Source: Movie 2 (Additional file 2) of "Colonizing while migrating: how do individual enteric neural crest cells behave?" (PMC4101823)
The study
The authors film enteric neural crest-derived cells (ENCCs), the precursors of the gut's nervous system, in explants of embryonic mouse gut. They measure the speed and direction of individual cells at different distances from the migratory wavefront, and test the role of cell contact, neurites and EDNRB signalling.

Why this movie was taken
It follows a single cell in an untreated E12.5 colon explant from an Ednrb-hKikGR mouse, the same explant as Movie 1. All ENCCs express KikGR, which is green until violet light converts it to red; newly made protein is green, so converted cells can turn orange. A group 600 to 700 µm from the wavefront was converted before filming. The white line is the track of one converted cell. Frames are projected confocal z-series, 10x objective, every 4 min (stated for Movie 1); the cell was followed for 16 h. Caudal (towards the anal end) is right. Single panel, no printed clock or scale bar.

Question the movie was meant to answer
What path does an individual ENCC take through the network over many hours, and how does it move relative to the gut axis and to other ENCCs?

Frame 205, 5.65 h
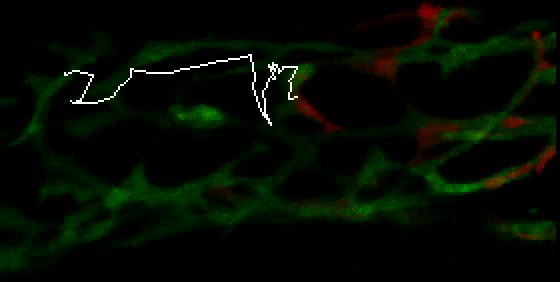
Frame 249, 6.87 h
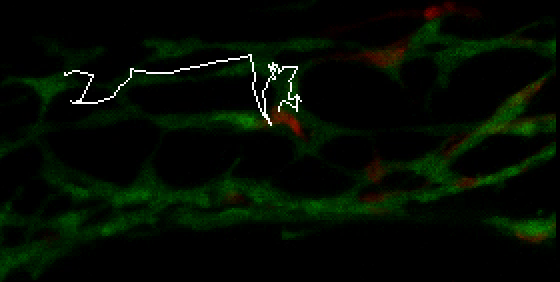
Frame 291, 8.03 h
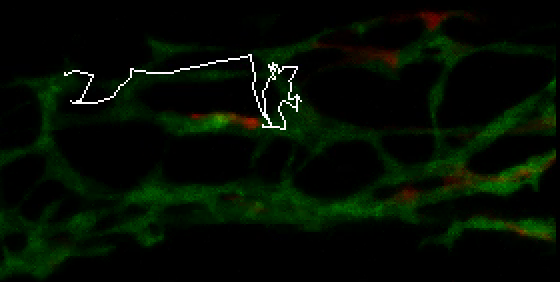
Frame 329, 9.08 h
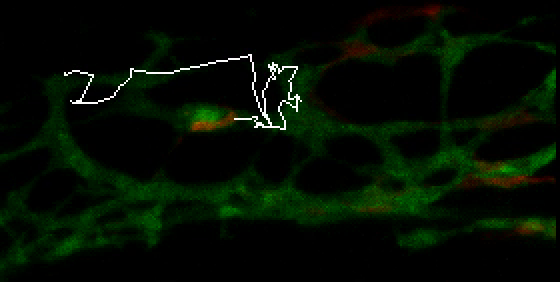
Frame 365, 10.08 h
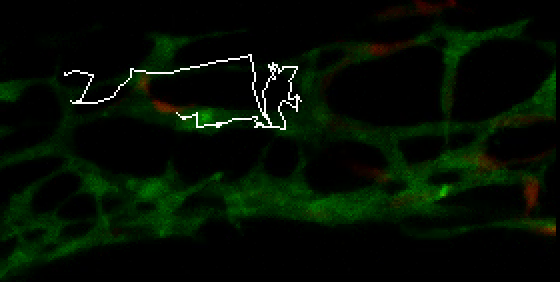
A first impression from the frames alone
The tracked ENCC fails caudally when the strand is a thread and succeeds on a similar route once it is thicker. Frames: between 5.65 and 7.3 h the cell sends long, thin caudal processes along a near-empty central thread, then withdraws them and goes rostrally. At 15 to 16 h, on the central strand in nearly the same region, now broader and made of unconverted cells, it makes a caudal run. Inference: the amount of ENCC substrate ahead may decide whether a protrusion becomes a body movement, so apparent random reversals could partly reflect local scaffold supply. This is one cell with two attempts.

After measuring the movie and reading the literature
A thick strand is not required to advance
A gut nerve precursor pulled back from a thread-thin strand and later moved along it once thicker, but one of its three forward runs started on an equally thin strand, so thickness is not a strict requirement, while a weaker influence cannot be judged from one cell.

Enteric neural crest cells move along strands made of one another and of neurites. The first reader proposed that this cell failed caudally on a thread and succeeded once the strand was thick, so cell supply ahead may gate movement. The test that would decide this, many cells scored by strand width ahead plus ablation, could not be done here. I have one cell, one failed attempt and three caudal runs.

The two episodes are real. At 5.5-6.6 h the cell reaches caudally with a thin process and withdraws it. The strand is 0-8 px wide. At 15-16 h almost the same place is 19-40 px wide and the cell advances 64 px. The twofold brightening of the movie does not account for this, since the thickening survives normalisation.

A strict requirement is contradicted by 1 of 3 runs: at about 1.5-2.1 h the cell covered 109 px at about 69 µm/h, entering a strand only 0-6 px wide. A second, faster run (about 82 µm/h) started on an intermediate 7-15 px; the run on the thick strand was slowest (about 24 µm/h). Across the track, caudal occupancy did not rank with later displacement in 10 of 10 settings (rho -0.01 to -0.14, p at least 0.53), while rostral occupancy did.

Several measurements go the other way. Two of three runs were on strands wider than the failed one. Pauses had the lowest caudal occupancy (0.05-0.15, against 0.25-0.26 in runs), a difference I did not test. The neighbourhood ahead was fuller in the thin-strand run (0.16-0.33) than in the failed attempt (0.00-0.01). When the cell turned rostral, the strand had thickened beside it but was still 0 px at x 390, so that leg is weaker evidence than it looks. Sixteen automatically linked tracks gave rho 0.41, p 0.11. A graded influence therefore stays open.

The paper plots this cell in Figure 2C and describes sudden reversals, mostly caudal travel in thick strands, and slower, undirected solitary cells. Figure 7 and Movie 6 show cells on thin neurites. Its discussion favours movement into low-density areas while keeping contact. The pairing is thus a new episode of known variable migration. What is seen is width, position and occupancy; cause, including neurites and depth hidden by 10x projection, is untested, and nothing here extends beyond this cell.

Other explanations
Scaffold supply as a graded influence (about 20%): for, the chosen pair, lowest occupancy in pauses, and rho 0.41 across 16 automatically linked converted tracks (p 0.11); against, 1 of 3 runs on an equally thin strand, the null rank test, and rostral movement having the highest caudal occupancy (0.51-0.52). A strict requirement is contradicted by that run. Two-sided balance of neighbours (about 10%): caudal-minus-rostral rho 0.45-0.49 (p 0.00-0.03), 0.33 (p 0.05) with the later horizon, and 0.11-0.29 (p 0.18-0.53) in 6 of 6 settings with converted cells masked; omitting the rostral leg gives 0.32-0.48 without a null test. Neurite, depth, or adhesion to the bright green neighbour in the crossing strand (about 5% as sole cause): compatible with a check, untested. Brightness artefact: unlikely, as thickening survives normalisation.

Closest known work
PMC4101823 (opened): same cell and track; reversals, caudal bias in thick strands, faster and more caudal movement with contact, neurites as substrate. What remains new is only the paired episode, thin strand with withdrawal then thicker strand with a run, in one cell. PMC3725693 (opened, passages): review; ENCDC trajectories unpredictable, cells advance along or leave chains, chain structure persists; no thickness test. PMC8222382 (opened, passages): later network reorientation, not single-cell advance. PMC5131347 (abstract only, not opened): EDN3 and integrin in ENCC adhesion and lamellipodium stability. PMC4757826 (abstract only, not opened): tissue stiffness and ENCC migration.

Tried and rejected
Brightness normalisation (thickening stays). Rank correlation of caudal occupancy with displacement (null in 10 of 10 settings). Two-sided asymmetry (significant unmasked, not after masking). 16 other converted tracks by automatic linking, not checked by eye (C vs displacement rho 0.41, p 0.11; asymmetry rho 0.30, p 0.25). Movie 6 thread width: mostly 1-5 px in frames 31-40, then 10-33 px at x 180-204 only in frames 43-46; by eye the green cell reaches further, so the threshold can miss dim green there. A check failed for memory and was rerun. Seven literature searches found no test of strand thickness against protrusion outcome; they cover titles and abstracts of open papers only.

